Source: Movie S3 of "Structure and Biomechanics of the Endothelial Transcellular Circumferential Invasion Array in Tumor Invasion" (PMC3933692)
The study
The authors add MDA-MB231 breast cancer cells to a cultured layer of human endothelial cells (HUVEC) and study the actin-myosin fibres of an endothelial cell around the pore where a cancer cell passes through it.

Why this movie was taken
It is a laser-cutting test on curved stress fibres at an invasion site, with more than one cut made in series. The HUVEC express GFP-RLC (green), a tagged myosin II regulatory light chain that marks myosin in stress fibres; the cancer cell is red. There is one panel, live, on a laser scanning confocal microscope with a 100x objective. Single fibres are targeted with a 405 nm laser at full power for 2 s. A white arrowhead and the label "Ablation" with a number mark the cut point. The printed clock (h:mm:ss) runs from 0:00:00 to 0:09:18. No scale bar is visible in the frames checked.

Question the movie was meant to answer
What happens to the targeted fibre, and to the other fibres and the cancer cell near it, after each laser cut?

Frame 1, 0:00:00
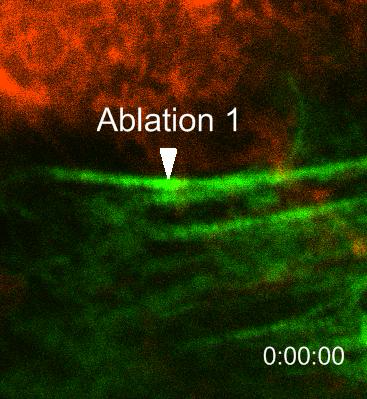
The endothelial cell holds a band of actin-myosin stress fibres along the edge of the site where the breast cancer cell is invading. GFP-RLC marks their myosin II, the motor that slides actin filaments together and keeps a fibre under tension; the actin itself is not labelled. The fibre nearest the cancer cell is the richest in myosin and bows around it, concave side inward. A second fibre runs roughly parallel deeper in the endothelial cell, with weaker ones beyond.

A tensed fibre tends to straighten, which here would press it toward the cancer cell. Something must therefore hold the bend: probably resistance from the cancer cell body, outward pull from the surrounding endothelial network, or both. Cutting should separate these. In other cells, severed stress fibres spring apart within seconds, showing stored tension; how neighbouring fibres and the cancer cell then move would reveal who was sharing the load.

For now the target fibre is continuous through the marked point, with no gap or retracted ends, so the array still looks mechanically intact. Small patches of cancer-cell signal lie among the endothelial fibres, possibly protrusions reaching over or under them, though one optical plane cannot settle which.

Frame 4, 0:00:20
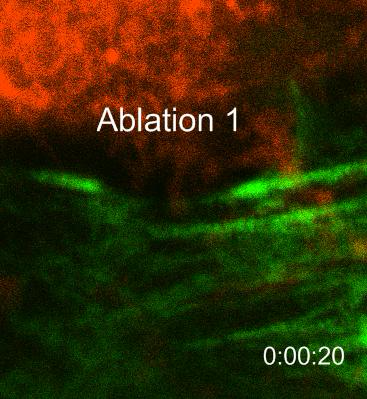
The endothelial cell's innermost fibre has been severed, and its two stumps have sprung apart along the fibre's own axis, so it was carrying tension. It was still continuous at 0:00:01. By 0:00:05 a gap had opened, and over the next 15 s it widened by only about another quarter to a third, so most of the recoil was over within seconds. Fast recoil that then slows is how severed stress fibres behave elsewhere, as viscoelastic cables (PMC4559901). Continued widening after the 2 s pulse argues against simple bleaching. GFP-RLC is bright in the stumps, especially near the cut ends, probably because shortening packs the myosin more densely.

The endothelial edge at the gap now sags away from the cancer cell into the endothelial cell. The fibre was therefore holding that edge in, against outward pull from the endothelial network, pressure from the cancer cell, or both. The second fibre stays unbroken and may now bear more load. The main cancer-cell body barely moves. A thin cancer-cell strand at the gap is not a new protrusion: it already overlapped the target fibre before the cut, dimmed with the pulse, probably by bleaching, and is returning.

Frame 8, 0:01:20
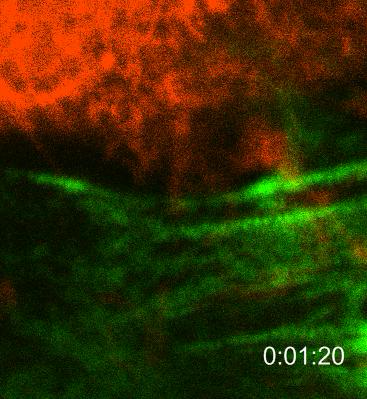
The cut fibre is in the slow tail of its recoil: over this minute the gap widens by only about another fifth, each stump creeping back a little along its axis. That fits a viscoelastic cable held back by its remaining attachments to the rest of the endothelial cell, though slow myosin-driven shortening of the stumps could look similar.

The sagging edge barely deepens, so the load has probably found a new balance. A faint GFP-RLC band now follows the edge more continuously between the stumps. This may be cortical myosin left by the cut or newly gathering there, but not a rebuilt fibre; a small focus shift could contribute, since signal rises elsewhere too. The second fibre remains unbroken and shows no clear bend.

The cancer cell's main body still holds its place. Finger-like strands from its margin toward the gap are clearer, possibly protrusions, but they were already faintly present, so advance through the opening is not established.

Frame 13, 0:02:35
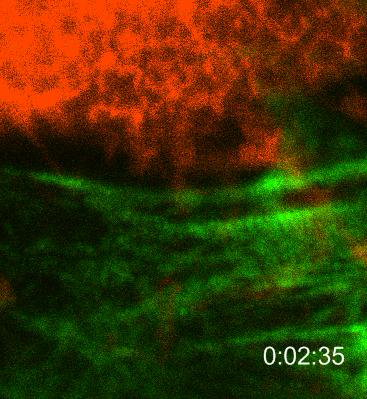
The endothelial cell now seems to be reinforcing the cut edge rather than continuing to give way. A faint GFP-RLC band between the stumps grows broader and more continuous, brightening by about two fifths while the second fibre brightens by only about a tenth. Over the same 75 s the edge moves steadily back toward the cancer cell, regaining about a third of its sag, while the far stump does not shift, so this is not drift of the whole cell. The stumps do not rejoin: the one on the denser side draws back a little further and the other dims, so the gap still widens slightly. Bridging by the old fibre is therefore unlikely. More probably, cortical actin and myosin are gathering along the unsupported margin and restoring some tension; elsewhere, overstretched stress-fibre sites recruit zyxin with VASP and alpha-actinin and regain actin (PMC3749209). A focus change could mimic part of the brightening.

The second fibre stays unbroken. Its tapered end near the cut shifts slightly the same way as the margin, and the rest hardly moves. The cancer cell's signal strengthens throughout, and its lobe beside the denser stump becomes better defined, but its strands do not clearly advance past the edge. Losing one fibre has not yet let it visibly push through.

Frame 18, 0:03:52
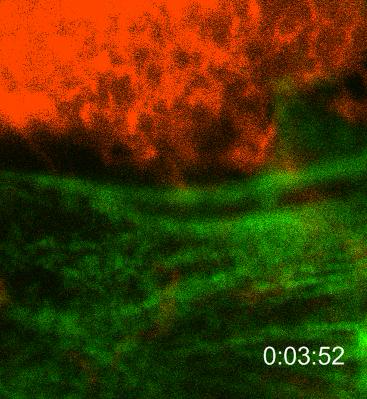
The endothelial cell holds its new balance with one fibre lost: the margin between the stumps stays about where it was, and the second fibre shows no break or clear new bend. The GFP-RLC band along the edge now runs almost evenly from stump to stump. Two changes bring this about. The band itself gains about a further fifth, while the second fibre beside it dims by about a tenth, so defocus alone does not easily explain the gain and more myosin at the edge remains likely. The stumps also fade, the dimmer one ever since early in the first minute and the denser one from about 0:02:50. Myosin may be leaving the slack ends, since in other cells stress fibres that lose tension tend to disassemble; but the uncut second fibre and a distant fibre also blur, so focus drift probably contributes to the fading.

The cancer cell's signal fills in behind the gap, and its lobe beside the denser stump spreads slightly along the margin. The thin strand still reaches the edge without extending deeper. This could be slow protrusion into space left by the cut, or more of the cell coming into the plane. The remaining cortex and fibres seem sufficient to contain it.

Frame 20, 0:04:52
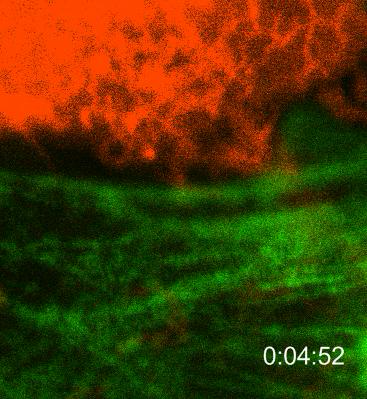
The endothelial cell holds its margin against the cancer cell for another minute: the edge between the stumps stays in place, so the load balance reached after the first cut looks stable. No second cut has been made yet. The GFP-RLC band along the edge becomes still more even as the denser-side stump dims, consistent with myosin leaving a slack fibre end. The uncut second fibre also turns diffuse, while some deeper fibres stay clear or sharpen. A focus shift is therefore the safer reading than real loss of that fibre.

The cancer cell is active inside but not advancing here. Dark, vacuole-like regions in its cytoplasm keep rearranging, while its lobe stays put. The thin strand keeps contact with the edge and now also runs a short way along it rather than crossing, so it may be an anchoring protrusion. Deeper in the endothelial territory, a thin branched thread of cancer-cell signal, cut off from the body in this plane, folds into a hook. It is probably part of a slender process above or below the endothelial cell, though label inside an endothelial organelle cannot be excluded. Beyond the denser stump, faint endothelial signal between two cancer-cell lobes draws back into a rounder outline, perhaps a small flap retracting, or the same focus change.

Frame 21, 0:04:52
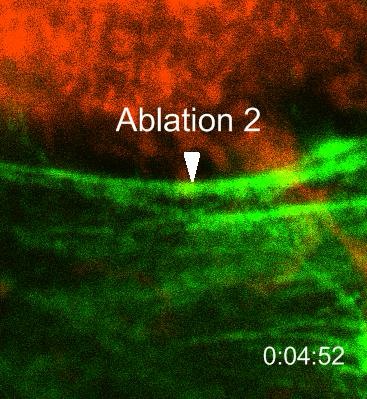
The endothelial cell has a continuous myosin-rich cable along the cancer cell, now the target of the second cut, with no gap yet. The clock has not advanced while structures sharpen, brighten and shift together toward the cancer cell, so this is almost certainly a refocus with a small change of field, not sudden assembly. It shows that defocus caused much of the earlier blurring, and brightness cannot be compared across it.

GFP-RLC runs unbroken across the old gap. The cable lies about as far from the second fibre as the faint margin band did just before, closer than before the first cut, so it may be that band in better focus: a cable rebuilt on the partly recovered edge. A neighbouring bundle that moved in, or an uncut one at another depth, would look the same. Its smooth bend suggests that it carries load, which this cut will test. A dense clump lies well beyond where the first stump ended, so it is probably a separate bundle. The second fibre is sharp up to a tapered end near the target.

The cancer cell's signal is weaker here, but a small spot meets the cable at the target, where the thin strand had touched the edge. More signal passes between the two fibres, runs obliquely deeper and curls back under or over the endothelial cell, probably as thin processes.

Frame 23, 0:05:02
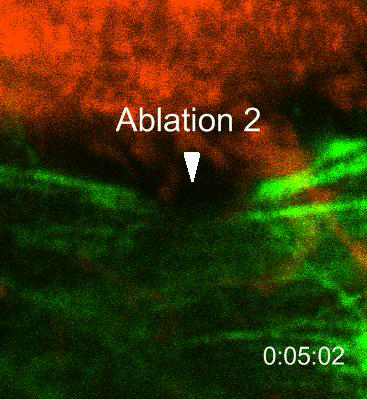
The endothelial cell's margin cable was under tension: this second cut splits it. It is still continuous at 0:04:53, but by 0:05:02 a wide gap separates the stumps. The margin beside the gap drops away from the cancer cell, further than after the first cut and almost to the level of the second fibre, so this cable was again holding the edge in. In endothelial tunnels opened by bacterial toxins, cutting the actin cable at the rim likewise widens the opening for seconds before it settles, and a second cut widens it afresh (PMC5490010). The denser-side stump is blunt and rich in GFP-RLC, probably from compacted myosin, while the other is dimmer and frayed.

The second fibre changes too: its tapered end near the cut point now stops well short of it. It may have joined the cut cable and recoiled with it, or been partly severed. Local bleaching is also possible, because diffuse GFP-RLC around the target dims.

The cancer cell's main body stays put. A faint strand now shows beside the gap, its tip beyond the former edge. A spot of cancer-cell signal already met the cable here before the cut, so this is probably the same contact carried with the falling margin. Most of the opening remains empty of cancer-cell signal, so no bulk advance has followed yet.

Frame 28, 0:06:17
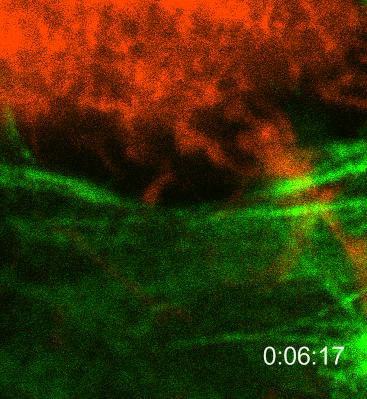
The endothelial cell settles into a new load balance after the second cut. The fast recoil is over: the denser-side stump draws back only slightly more, and its blunt, myosin-rich end fades and tapers, while the opposite stump becomes smoother. The margin between them stays lowered, without the partial return that followed the first cut within a similar time. It grows better defined but again has no thick cable; the second fibre's tapered end now lies close along it and may bear part of its load.

Diffuse GFP-RLC returns around the target, and the second fibre's tapered end reaches back toward the cut. This favours local bleaching followed by exchange of unbleached myosin over severing or recoil of that fibre, though regrowth is possible.

The cancer cell's faint strand becomes a distinct finger by about 0:05:17, then persists with its tip on the lowered edge. Because a contact was already there before the cut, the finger probably keeps hold of the receding margin rather than growing into released space; some of its brightening could be recovery from bleaching. Deeper in, the thin hooked thread of cancer-cell signal straightens into a long oblique line, so slender processes go on moving among the endothelial fibres. The main body does not follow, so the remaining endothelial edge still appears to contain it.

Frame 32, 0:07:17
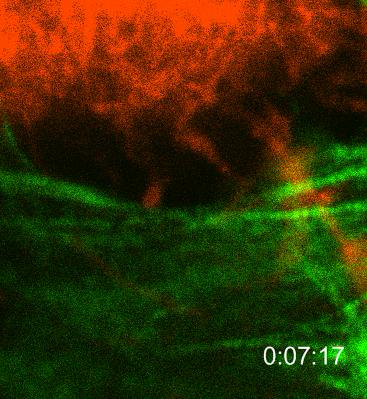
The endothelial cell keeps its balance after the second cut, while the cancer cell thins out or draws back near the opening. The stumps neither rejoin nor recoil noticeably. The margin's slight further drop, made in one step at about 0:07:02, is shared by the second and distant fibres and by the cancer cell, so it is drift rather than fresh yielding. GFP-RLC in the second fibre's tapered end reaches a little further back toward the gap, supporting bleaching and exchange, or some regrowth.

The cancer cell's lobe beside the denser stump narrows, and the neighbouring strand becomes thinner and tapers toward that stump, mostly after 0:06:47. The finger shortens from its base while its tip stays on the endothelial edge, as expected if it is held there by a lasting contact. This looks like cytoplasm withdrawing from protrusions still attached at their tips, though part of the cell could be leaving the plane, since its deeper oblique process becomes slightly clearer.

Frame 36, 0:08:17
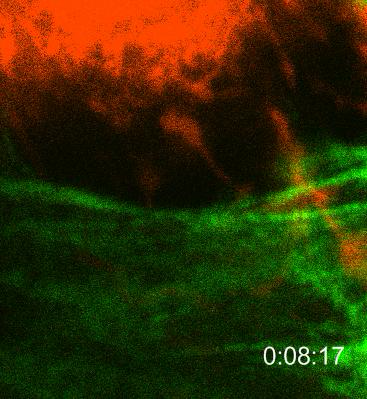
The cancer cell continues to draw back from the endothelial margin rather than pushing through the second cut, leaving thin processes that still reach the edge. Its dim peripheral cytoplasm clears while the main body brightens. The strand toward the denser stump becomes a smooth, tapering club, and its link to the body thins and is lost from view by 0:08:17, while its tip stays at the margin. The lobe beside that stump also narrows to a strand. The finger in the gap rounds up, then fades after 0:07:47 and lifts off the edge, leaving only a faint thread.

These shapes resemble the tethers other cells leave when they retract from adhesion sites, so cytoplasm is probably flowing back while the tips hold on. Focus drift is a real alternative, because the opposite stump and a distant fibre blur too, and the "detached" strand may connect out of plane.

The endothelial margin hardly moves and the stumps do not rejoin. With the cancer cell thinning behind it, the edge is probably held mainly by the endothelial cell's own remaining cortex and fibres.

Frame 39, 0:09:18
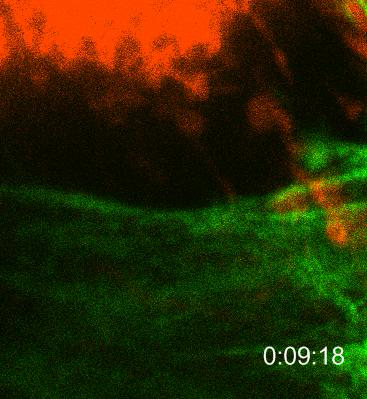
The cancer cell keeps withdrawing its processes, and those that remain become rounded and beaded. The club-shaped strand dims to a round remnant on a barely visible thread that still touches the endothelial edge. The next strand swells into a bulb at its body-side end, mostly after 0:08:32, while its other end stays at the margin. The deeper oblique process shortens toward the margin and ends in a bright knob, and the curled process beside it thins almost out of view. Cytoplasm is probably pooling along narrow tethers, or the bulb is a bleb; a shift in plane could contribute.

Beside these processes, GFP-RLC condenses into a round clump by 0:08:32, and a cancer-cell pocket becomes more clearly outlined by myosin-rich endothelium. This could be local contraction around a thin process, or simply compaction of the existing bundle.

The ends left by the second cut never rejoin, and the opposite stump dims and dips slightly. Over the movie, each cut released tension and lowered the margin locally. After the first the edge regained part of its height and a cable again spanned it; after the second it stayed low for the four minutes recorded. Neither cut was followed by bulk invasion through the gap.

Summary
An endothelial cell borders the invading cancer cell with curved stress fibres, in which myosin II pulls on actin (unlabelled here). The innermost fibre was continuous at 0:00:01. After the first cut, a gap opened by 0:00:05, widened by about a quarter to a third by 0:00:20, then crept, as expected of a tensed viscoelastic cable. The unsupported margin sagged away from the cancer cell. From about 0:01:20 a GFP-RLC band strengthened along it, and by 0:04:52 the edge had regained about half of its sag. After a probable refocus at 0:04:52, GFP-RLC ran unbroken along the margin, as a rebuilt cable, a neighbouring bundle, or one at another depth. The second cut split it by 0:05:02, and the edge dropped again and stayed low, so this cable also bore tension. A thin cancer-cell finger, probably a contact that predated the cut, stayed on the lowered edge. From about 0:06:47 the cancer cell thinned near the opening, and by 0:09:18 its bright body lay farther from the margin, with rounded remnants and threads between. Remaining cortex and fibres probably held the edge.

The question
The movie answers partly. It is clear for the targeted fibres: each snapped apart and the nearby margin fell away from the cancer cell (0:00:00 to 0:00:20; 0:04:52 to 0:05:02), and the ends of the second cut did not rejoin. For neighbours it is less clear: the second fibre survived the first cut without obvious bending, but its tapered end vanished near the second cut and partly returned by 0:06:17, probably bleaching and recovery. The cancer cell did not push through in bulk; its thin processes kept touching the edge, then its body withdrew (0:06:47 to 0:09:18). Focus changes, one plane and no uncut control prevent attributing that withdrawal to cutting.

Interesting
First, the margin carried a tensed cable again within five minutes of the first cut. In a companion recording of one cut beside an invading cell, a myosin-rich rim also spanned the gap again by about eight minutes, whereas a fibre cut in a resting cell retracted out of view and was not replaced in eleven. Rim repair is therefore plausible, as inferred for endothelial tunnels (PMC5490010). I am confident of the tension, but unsure of the cable's origin. Imaging actin and myosin in z-stacks, with and without a ROCK inhibitor, would test it.

Second, the cancer cell drew back after the second cut, leaving rounded, thread-linked processes at the endothelial edge. It may need a tensed rim for grip, or laser damage may have triggered retraction. Confidence is moderate for retraction, low for cause. Sham pulses beside the fibre, volume imaging and an adhesion marker would help.

Third, thin threads of cancer-cell signal moved among the deeper endothelial fibres throughout, folding, straightening and partly fading, and by 0:09:18 myosin-rich endothelium outlined a cancer-cell pocket beside the denser stump. The endothelial cell may be gripping a process there, though bundle compaction or overlap could look alike. Confidence is low. Three-dimensional imaging with a membrane marker, then cutting this rim, would show whether it is closed and contractile.

